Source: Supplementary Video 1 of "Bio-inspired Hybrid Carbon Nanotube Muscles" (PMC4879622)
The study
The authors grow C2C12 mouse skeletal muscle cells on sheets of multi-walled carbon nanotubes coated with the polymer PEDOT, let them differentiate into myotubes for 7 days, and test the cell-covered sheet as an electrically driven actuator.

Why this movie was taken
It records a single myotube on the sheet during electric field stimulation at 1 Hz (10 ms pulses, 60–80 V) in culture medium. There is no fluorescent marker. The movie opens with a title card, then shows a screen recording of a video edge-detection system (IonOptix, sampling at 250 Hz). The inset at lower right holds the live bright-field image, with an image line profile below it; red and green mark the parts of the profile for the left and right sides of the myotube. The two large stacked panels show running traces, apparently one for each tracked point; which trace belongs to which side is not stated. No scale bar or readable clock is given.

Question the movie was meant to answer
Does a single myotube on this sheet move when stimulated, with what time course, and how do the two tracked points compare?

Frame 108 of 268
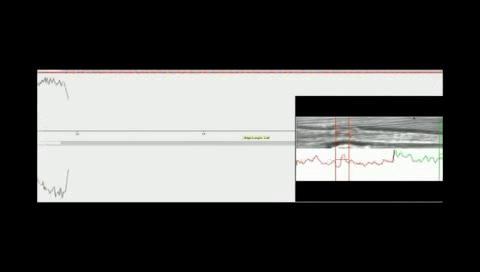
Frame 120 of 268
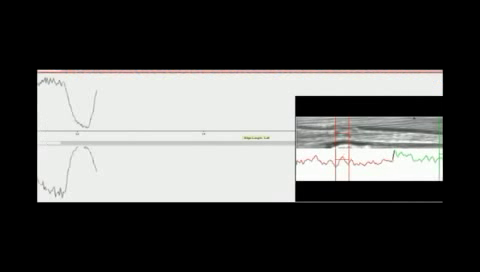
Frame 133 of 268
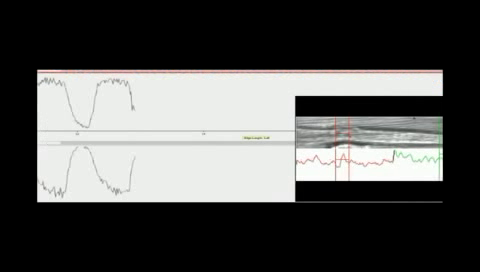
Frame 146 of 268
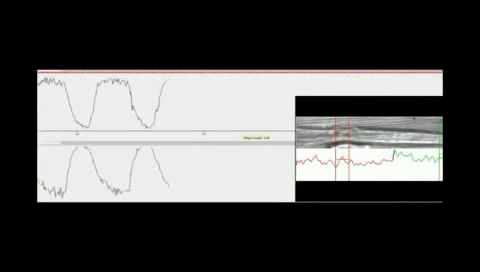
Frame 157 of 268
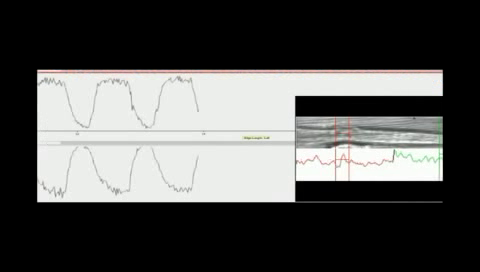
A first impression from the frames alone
The two parts of one myotube relax with opposite time courses: one eases early and creeps back, the other holds and then snaps back. Frames: the lower trace leaves rest abruptly and returns gradually. The upper leaves more gradually, reaches a trough, turns sharply and returns at least as steeply as it left. The order recurs in every twitch where both traces are readable, and the live profile shows the same left-right contrast. Established knowledge: isolated myofibrils relax in a slow phase and then a fast one, in which some sarcomeres 'give' and lengthen before others. Inference: weaker sarcomeres on the left may yield first while the right still holds tension, so relaxation could spread along the myotube. Local differences in adhesion or stiffness are a simpler alternative.

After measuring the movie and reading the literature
Two spots on a myotube relax differently
In four of four readable twitches of one cultured muscle cell, the trace of one tracked spot returned slowly with a long tail while the other returned faster than it left, but the movie does not show why and the live image only partly backs it up.

A video edge detector reports where a feature of a twitching muscle cell sits, not the tension or length of the sarcomeres there. That distinction decides this case, which rests on one cell in one recording.

First, what went against the finding. The lower trace runs off the top of its panel, so whether that side 'eases early' cannot be read from the traces, and half-return times are nearly equal on both (about 500 ms). In the live line profile the long tail is not cleanly a left-side property: the window nearest the right marker has less tail than the left tracked window in only 4 of 7 twitches. The inset also refreshes in jumps about every half twitch, so it cannot prove a snap.

What remains is solid but narrow. In 4 of 4 readable twitches the upper trace returns faster (67-90 ms) than it departs (102-128 ms), although one of these gaps is below a pixel. In 4 of 4 the lower trace returns slowly (135-189 ms), and the slower lower return survives any reasonable correction for clipping. Its abrupt departure does not. In the profile, features on the two sides move toward each other in 7 of 7 twitches. The right side builds up later in 6 of 7 and stays near its peak longer in 5 of 7, with the others equal.

What causes this is untested. Displacement is uneven along the cell, so a partly held, unevenly loaded myotube is my preferred reading (about 50%). I tested its simplest form, a common shift of the whole field. It accounts for about half of the second pattern of motion and helps prediction of held-out twitches only slightly. A detector effect is close behind (about 30%), because the left peak changes shape as it moves and the right tracked window is nearly off-screen. Sarcomeres giving way in sequence is possible, but that phenomenon is about force in isolated myofibrils, no ordered delay is seen, and neither sarcomeres nor calcium were imaged.

The paper says the two points have 'similar kinetics' and treats slow relaxation as normal physiology. Fig. 2c plots two near-parallel, slow-tailed curves, which do not match the movie's upper trace; whether they are the same recording is unknown. Uneven contraction along myotubes is already acknowledged in PMC10427763. What is left as new is the opposite shape at two points of one cell. The only other movie cannot test it. It is mainly a caution against reading twitch kinetics from a single tracked point.

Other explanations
1) Edge-detector effect (about 30%): each point is a crossing of a fixed grey level, and the left peak changes height and shape as well as moving. FOR: the live profile does not clearly reproduce the tail contrast. AGAINST: the later build-up and longer hold on the right appear in windows that do not use the crossing. Needed test, changing threshold and window: cannot be run.
2) Weak sarcomeres giving way in sequence (first reader; about 10%). FOR: slow-then-fast relaxation is established in myofibrils (PMC7932984). AGAINST: that is force at fixed length; half-return times are nearly equal; no ordered delay across six left windows. Needed test, sarcomere labelling and calcium: cannot be run. Not excluded.
3) Display clipping: makes the lower peak unreadable and may create its abrupt departure, but not its slow return.
4) Video compression: may sharpen the inset 'snap', not the drawn traces.
5) Upper trace = length, lower = left edge (about 5%): length should then mirror the larger left motion, and baseline noise should mirror; neither is seen (zero-lag correlation about 0, -0.21 to -0.23 at 1-2 px). This noise test is weak at this resolution.

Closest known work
NEAREST: PMC10427763 (opened), image velocimetry on twitching myotubes; Methods: 'Because of the heterogeneity of contraction along the muscle cell, myonuclei were used as reference points'. Same: a myotube contracts unevenly along its length. Left as new: opposite departure/return shapes at two points of one myotube, in one recording.
PMC4726327 (opened): stimulated C2C12 myotubes; lesions lengthen while neighbouring sarcomeres shorten. Same: uneven strain in this cell type. Differs: tetanus, no relaxation timing.
PMC7932984 (opened): myofibril relaxation starts when a few weak sarcomeres give way. Differs: force in isolated myofibrils.
PMC10808998 (opened): uneven sarcomere lengths in active rabbit myofibrils; steady states only.
PMC7351515 (not opened, abstract opening): modelled non-uniform strain along muscle fibres from lateral loads.

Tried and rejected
Rescaled the clipped peak by 1.1-1.3. Looked for mirrored noise (not found; weak test). Tracked nine profile windows with a synthetic positive control. Regressed traces on inset motion over many lags: too collinear and lag-dependent to use. Checked frame-to-frame jumps by region. Fitted a field-wide common shift with held-out twitches: only partial support. The other movie's outline moves 2-3 px left and 1 px right, too coarse for timing. Nine literature searches, open-access subset only, showed no report of opposite relaxation shapes at two points of a twitching myotube.

